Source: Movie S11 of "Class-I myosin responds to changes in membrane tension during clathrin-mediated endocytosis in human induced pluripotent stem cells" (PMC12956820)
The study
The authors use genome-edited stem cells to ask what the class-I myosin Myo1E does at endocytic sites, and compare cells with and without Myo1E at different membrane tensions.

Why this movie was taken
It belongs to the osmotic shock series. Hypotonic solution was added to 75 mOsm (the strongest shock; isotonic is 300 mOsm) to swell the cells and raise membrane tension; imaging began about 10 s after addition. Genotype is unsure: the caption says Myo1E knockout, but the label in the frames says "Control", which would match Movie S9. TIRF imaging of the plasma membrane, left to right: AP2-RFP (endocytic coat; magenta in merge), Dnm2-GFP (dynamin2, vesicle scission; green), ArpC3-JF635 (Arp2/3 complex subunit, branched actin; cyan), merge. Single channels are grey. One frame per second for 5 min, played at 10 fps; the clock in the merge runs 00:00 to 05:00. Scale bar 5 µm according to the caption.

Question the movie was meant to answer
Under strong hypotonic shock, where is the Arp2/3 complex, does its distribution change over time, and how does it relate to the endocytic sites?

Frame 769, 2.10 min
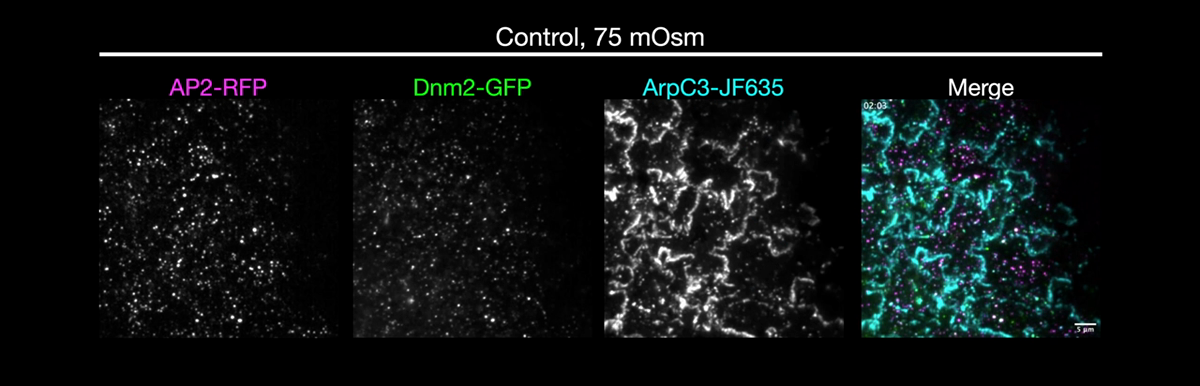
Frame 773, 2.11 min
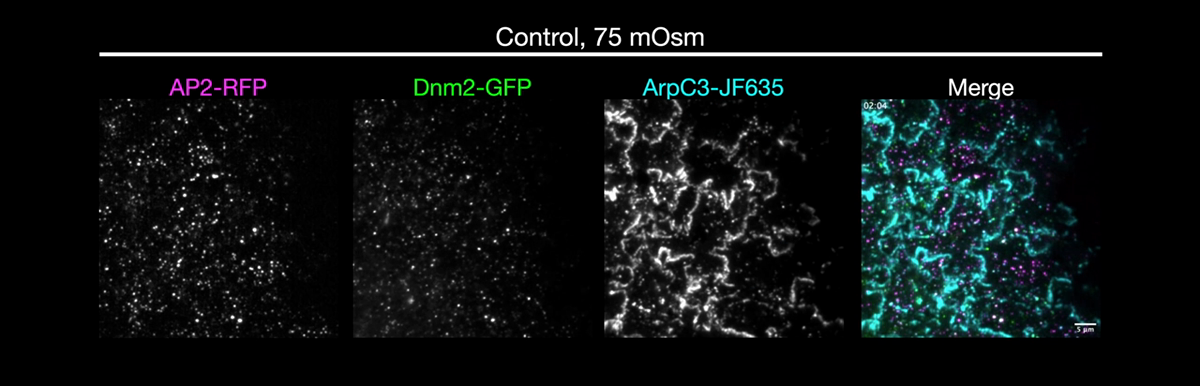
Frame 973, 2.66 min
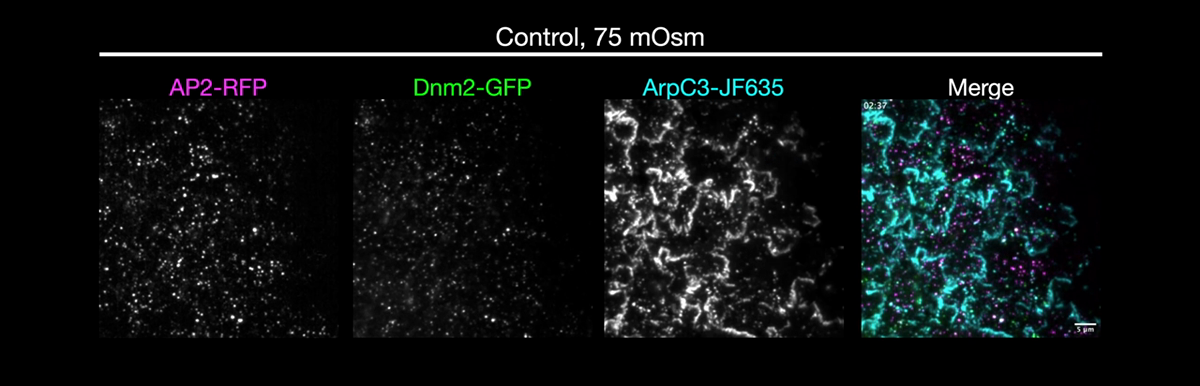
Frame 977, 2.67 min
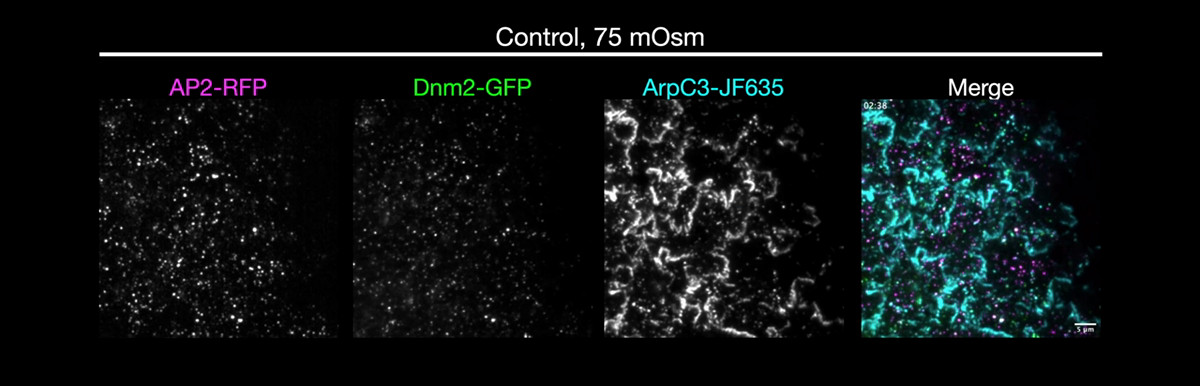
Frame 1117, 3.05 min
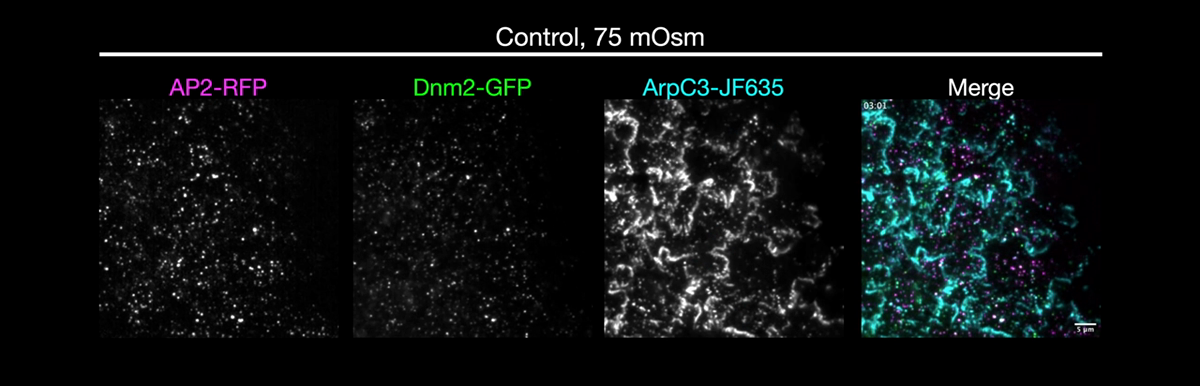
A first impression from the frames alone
Arp2/3 has a second phase: after condensing into lines, the network breaks up into spots and short rods across much of the field. Frames: patches become thin continuous lines by about 1.7 min. From about 2-3 min many lines become beaded or lose contrast, while the formerly dark membrane between them fills with small ArpC3 spots and rods. By 5 min the pattern is granular well beyond the one strip described in the notes. Established: swollen cells can begin to recover volume within minutes, and actin nucleation can switch between extended fronts and small foci. Inference: a line phase during peak stretch may be followed by a spot phase during adaptation. A shift in available nucleators is another possibility. Bleaching alone should not create new spots in dark membrane, although slow focus or contact change could reveal them.

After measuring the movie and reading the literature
Arp2/3 lines sharpen, then turn granular after swelling
In one field of strongly swollen human stem cells, a marker of branched actin first looks more line-like for about two minutes and then more granular, a change not seen in two unshocked wild-type movies but partly seen in both knockout movies, and whose cause was not tested.

What could not be tested comes first: tension, volume, nucleators and membrane contact were not measured, and no second wild-type ArpC3 movie at 75 mOsm was available. The claim rests on one field.

The first reader proposed that Arp2/3 condenses into lines and that the network then breaks up into spots. A late granular stage is really there; wholesale break-up is not shown. An intensity-free measure of line-ness rises from 0.371 to 0.392 by 90-120 s and falls to 0.325 by the end. It falls outside the already noted strip as well as inside it, and dimming the mid-movie frames (0.395) or blurring them (0.408-0.463) does not reproduce the fall. Spot density late is 0.104 per um2 against 0.081 expected from dimming alone. Membrane dark at 85-110 s ends with more spots than it had at the start (0.055 against 0.034).

Several measurements go against the strong reading. Uncorrected spot density rises by about 100 s and then stays flat. Spreading of signal begins at the start, not in a second phase. Ten of 31 tiles gain spots but eight lose them, and births of detectable spots do not rise. Segmented line length does not collapse, and long loops survive to 295 s. I did not trace any spot to a line.

Controls are mixed. Two of two unshocked wild-type movies stay flat. The one other 75 mOsm ArpC3 movie, labelled knockout, shows the same reversal more weakly (0.396, 0.420, 0.382) and a similar dimming-corrected spot excess (0.068 against 0.055), but no spreading. The isotonic knockout also loses line-ness late (0.350 to 0.320), which weakens shock specificity. No dependence on Myo1E can be claimed. On-screen labels suggest shifted captions, so this movie is probably wild type.

Some spots sit at dynamin sites, more than chance, but this overlap does not grow outside the strip, and in the strip it was already high at the start. AP2 and dynamin dim strongly, so the endocytic share is unresolved.

The paper reports more ArpC3 puncta and edge signal and counts sites per whole movie, without a sequence in time. Recovery of endocytosis within minutes in shocked yeast and Arp2/3-driven pattern transitions in adhering HeLa cells are the nearest relatives elsewhere.

My reading: a real redistribution in this field (55%), with contact change the main rival (25%). Replicate wild-type shock movies with a membrane marker would decide.

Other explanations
(a) Slow change of membrane-glass contact or cell overlap revealing existing structures: 25%. For: early loss of haze, AP2 spot width 6.1 to 7.1 and detected AP2 spots 208 to 115. No membrane marker, so not excluded.
(b) Ordinary ArpC3 turnover or cell-to-cell drift: 15%. For: isotonic movies lose line contrast and refill dark areas; sm09 loses coherence late. Against: sm08 and sm02 are flat.
(c) Bleaching, noise or defocus alone: 5%. Simulated dimming leaves coherence unchanged and blur moves it the wrong way. The simulation used smoothed noise and cannot reproduce the video compression exactly.
Sub-readings of a real redistribution, not separable here: recovery of volume or tension; a nucleator switch; recruitment to clathrin sites as in the paper. Myo1E dependence is not supported: the knockout shows the same reversal and a similar dimming-corrected spot excess, lacking only the spreading, with one field each.

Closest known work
PMC12956820 (source, opened): same shock and marker, more ArpC3 puncta and edge signal; no timing within a movie. This is the nearest. What is left as new is only the order in time, in one field.
PMC9045820 (opened, passages): fission yeast after hypotonic shock, endocytic density drops and recovers in 2-6 min; similar time scale, but yeast endocytic events, no lines.
PMC5316839 (opened, passages): HeLa cortex moves from vortices to stars to asters, driven by Arp2/3; also a pattern transition at the adherent surface, but during adhesion, over hours, without shock.
PMC4900667 (opened, passages): 70 mOsm shock raises tension, activates mTORC2 and abolishes neutrophil polarity; no spot phase in the passages read.
PMC3206032 and PMC9217951 (abstracts only): ventral F-actin waves as spots and fronts; branched actin at stalled clathrin sites.

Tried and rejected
Small-component share as a line/spot split: went against the claim, but is dominated by merging of neighbours. Dark-membrane refill as proof alone: rejected, since a region chosen as dark refills in every movie. Spot birth rate and duration: no rise. Overlap of AP2 or DNM2 sites with ArpC3: little change after 90 s (AP2 0.11 to 0.12, DNM2 0.24 to 0.26). Bleaching and blur: simulated, rejected as sole cause. Myo1E dependence: dropped after rechecking the dimming-corrected spot counts. Repeated frames are playback duplicates, about 6 file frames per second of clock, and were subsampled.

